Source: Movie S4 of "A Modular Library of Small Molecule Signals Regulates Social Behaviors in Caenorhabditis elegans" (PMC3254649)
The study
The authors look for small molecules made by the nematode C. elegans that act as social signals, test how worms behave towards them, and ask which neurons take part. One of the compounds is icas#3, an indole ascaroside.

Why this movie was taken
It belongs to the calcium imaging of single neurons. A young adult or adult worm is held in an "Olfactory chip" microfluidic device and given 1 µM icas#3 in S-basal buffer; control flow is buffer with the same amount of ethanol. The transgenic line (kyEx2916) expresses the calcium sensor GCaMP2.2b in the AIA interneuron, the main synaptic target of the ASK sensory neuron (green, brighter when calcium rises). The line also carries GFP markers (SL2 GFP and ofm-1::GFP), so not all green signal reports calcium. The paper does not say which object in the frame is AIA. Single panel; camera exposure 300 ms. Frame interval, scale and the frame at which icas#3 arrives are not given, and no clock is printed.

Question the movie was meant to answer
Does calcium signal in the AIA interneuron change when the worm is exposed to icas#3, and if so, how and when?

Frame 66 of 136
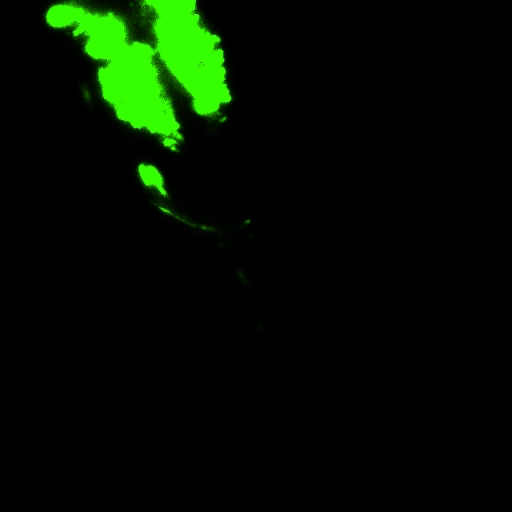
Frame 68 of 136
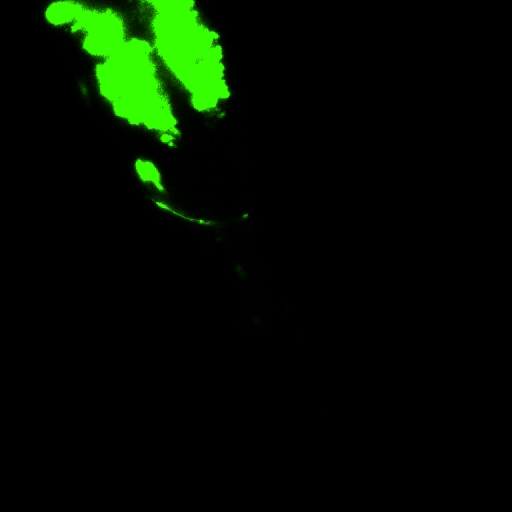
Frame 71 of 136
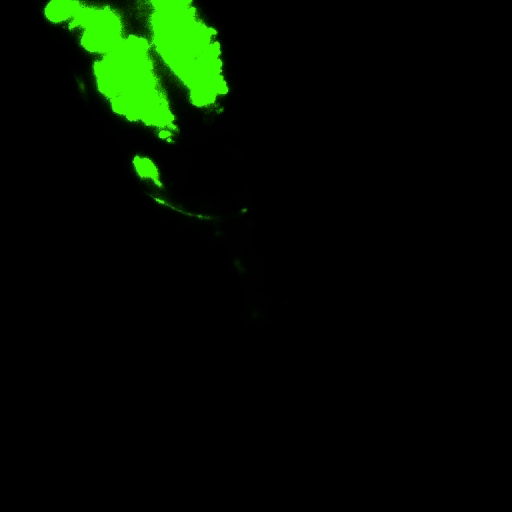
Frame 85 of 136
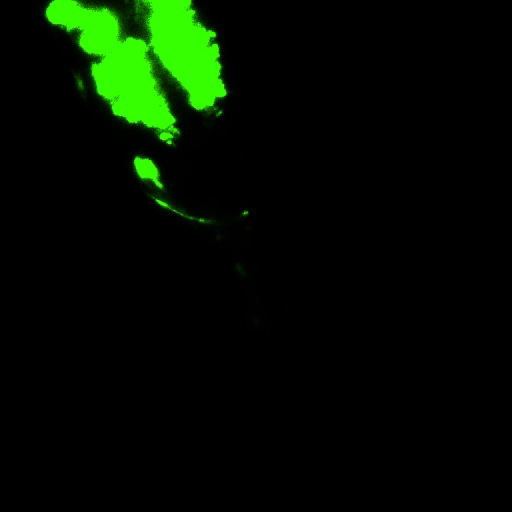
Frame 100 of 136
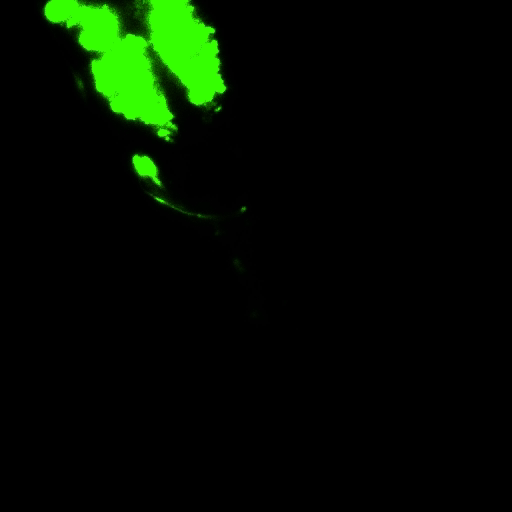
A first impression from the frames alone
AIA calcium seems to climb as a staircase of graded rises before one slow decay. Seen: displayed neurite brightness peaks at about 2-fold (68), 2.7-fold (74) and 3.6-fold (87-88) over the early level. Each rise starts before the last has cleared, from troughs of about 1.4 and 1.7-fold, and the signal then decays to rest by about 102. The head is still at 87 and nearly still at 74, and spots outside AIA do not follow. Known: in another setting AIA neurites showed a stable baseline and all-or-none depolarization (PMC6894930). Inference: AIA may sum repeated inputs, or maintained relief from inhibition may let regenerative events recur on raised calcium. Sensor unbinding slower than the event interval could also build the staircase from equal events.

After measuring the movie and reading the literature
Stepwise AIA calcium climb is already plotted
In this one worm the AIA nerve fibre really does brighten in several mounting steps before fading, but the paper's own graph almost certainly shows the same recording as its light-blue line, and the movie cannot tell whether AIA adds up inputs or fires all-or-none for varying times.

AIA is the main synaptic target of the ASK sensory neuron, and this movie was made to ask whether icas#3 changes its calcium. What cannot be tested comes first: there is one animal, with no raw data, reference colour, voltage, buffer movie or ASK-ablated movie. Nothing below establishes cause.

Seen: the neurite reaches 2.1, 2.8 and 3.8 times its early displayed brightness at frames 68, 74 and 87-88, with troughs of 1.4 and 1.8 between, and is near rest by 102. Two other extractions agree (r at least 0.995; noise about 0.02). The head is nearly still at 74 and 87-88. Against a tidy staircase, the rise to 68 starts almost from rest while the head moves, a small bump at 80 breaks the growth, the transient at 39 exceeds those at 51 and 61, and some reference spots are not flat.

Mechanism: strictly identical events fit worst (R2 0.71-0.73; 0.81-0.83 with a supralinear sensor). Equal-amplitude events of differing duration, as AIA's known bistability would allow (PMC6894930), reach about 0.95; graded events reach about 0.97. The graded version has the better AIC, but on one display-scaled trace with assumed baseline and hand-set onsets that does not decide. A single decay of about 2 s suffices, so my earlier argument from lengthening decays is weakened. Unequal effective drive is favoured; summation of inputs is untested. A graded calcium signal need not mean graded voltage, so the movie does not contradict PMC6894930.

The decisive point is in the source. Fig 5D plots individual animals over 40 s, with icas#3 from 10 s. Spreading 136 frames over 40 s, the movie correlates 0.91 with the cyan trace and at most 0.38 with the other four icas#3 traces at the same timing; large circular shifts reach at most 0.65. Against this, cyan has an early bump near 8 s where the movie is flat, amplitudes differ, and I digitised by eye. The identity is still very likely. The authors averaged only the first peak after exposure, leaving out the largest step.

The same figure limits any general claim. The climb appears in 1 of 5 icas#3 traces, probably this very animal, so independent repeats are 0. Other icas#3 traces show one or more separate peaks, and at least one of about five buffer traces drifts up to about 20%. Larval AIA did not respond to crude pheromone in another setting (PMC12854193).

Verdict: real in this animal, already plotted in the source, mechanism undecided, low interest.

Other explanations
1) Identical events stacking in a slow linear sensor: R2 0.71-0.73, AIC -90 to -93 on three baselines; 0.66-0.72 with impulse-like events. About 0.05.
2) Identical events on a supralinear sensor: R2 0.81-0.83, 0.80-0.84. Display scaling is unknown, so not excluded. About 0.2.
3) All-or-none depolarisations of unequal duration, as AIA bistability would allow (PMC6894930): R2 0.947-0.956 with one decay of about 2 s. Fitted durations are only 0.1-0.5 s, at or near the frame interval, so they act much like amplitudes. About 0.35.
4) Graded events or summed sensory input: R2 0.963-0.970 (free amplitude), about 0.975-0.98 with both free. The AIC advantage over 3 is about 18-20, but the residuals are not independent. It does not show that inputs were summed. About 0.35.
Correction to my first analysis: crude decay times lengthen from 0.66 to about 2 s, but a single decay of about 2 s fits overlapping events well, so the lengthening does not by itself exclude a common impulse response.
5) Motion or focus: may add to 68 and 115; unlikely at 74 and 87-88. About 0.05 as main cause.
6) Display nonlinearity: powers 0.5-2 keep peak order 68<74<88. It changes step sizes but does not create steps.
7) Activity unrelated to icas#3: not excluded in one animal. This overlaps with 2-4 (origin, not shape). Large coloured peaks in Fig 5D all follow onset, but buffer animals also fluctuate up to about 20%.

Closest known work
PMC3254649 (opened, a check onward): almost certainly the same recording, plotted as cyan in Fig 5D. What is left is only the remark that its steps overlap and mount, and that neither simple summation nor all-or-none firing can be read from it.
PMC6894930 (passages opened): the nearest other paper. AIA neurite GCaMP and voltage are all-or-none to current steps, with stable baseline and unreliable, delayed responses to weak input. Same cell and compartment; different stimuli, and no mounting train in the passages read.
PMC12854193 (passages opened): AIA processes in L4 larvae respond to food and not to crude pheromone extract over 15 s. Different stage and stimulus; it neither tests icas#3 nor supports a general pheromone response.
Macosko et al. 2009 (PMC2760495 tried, not open): the AIA ascaroside traces that the source calls similar could not be checked.

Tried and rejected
Motion, focus, repeated frames, saturation and alignment error as sources of the main steps. Match to the green, red, magenta and blue traces. Strictly identical linear events. My own argument from lengthening decays, weakened by a check. Soma readout, because it is clipped. Literature searches found no closer paper.

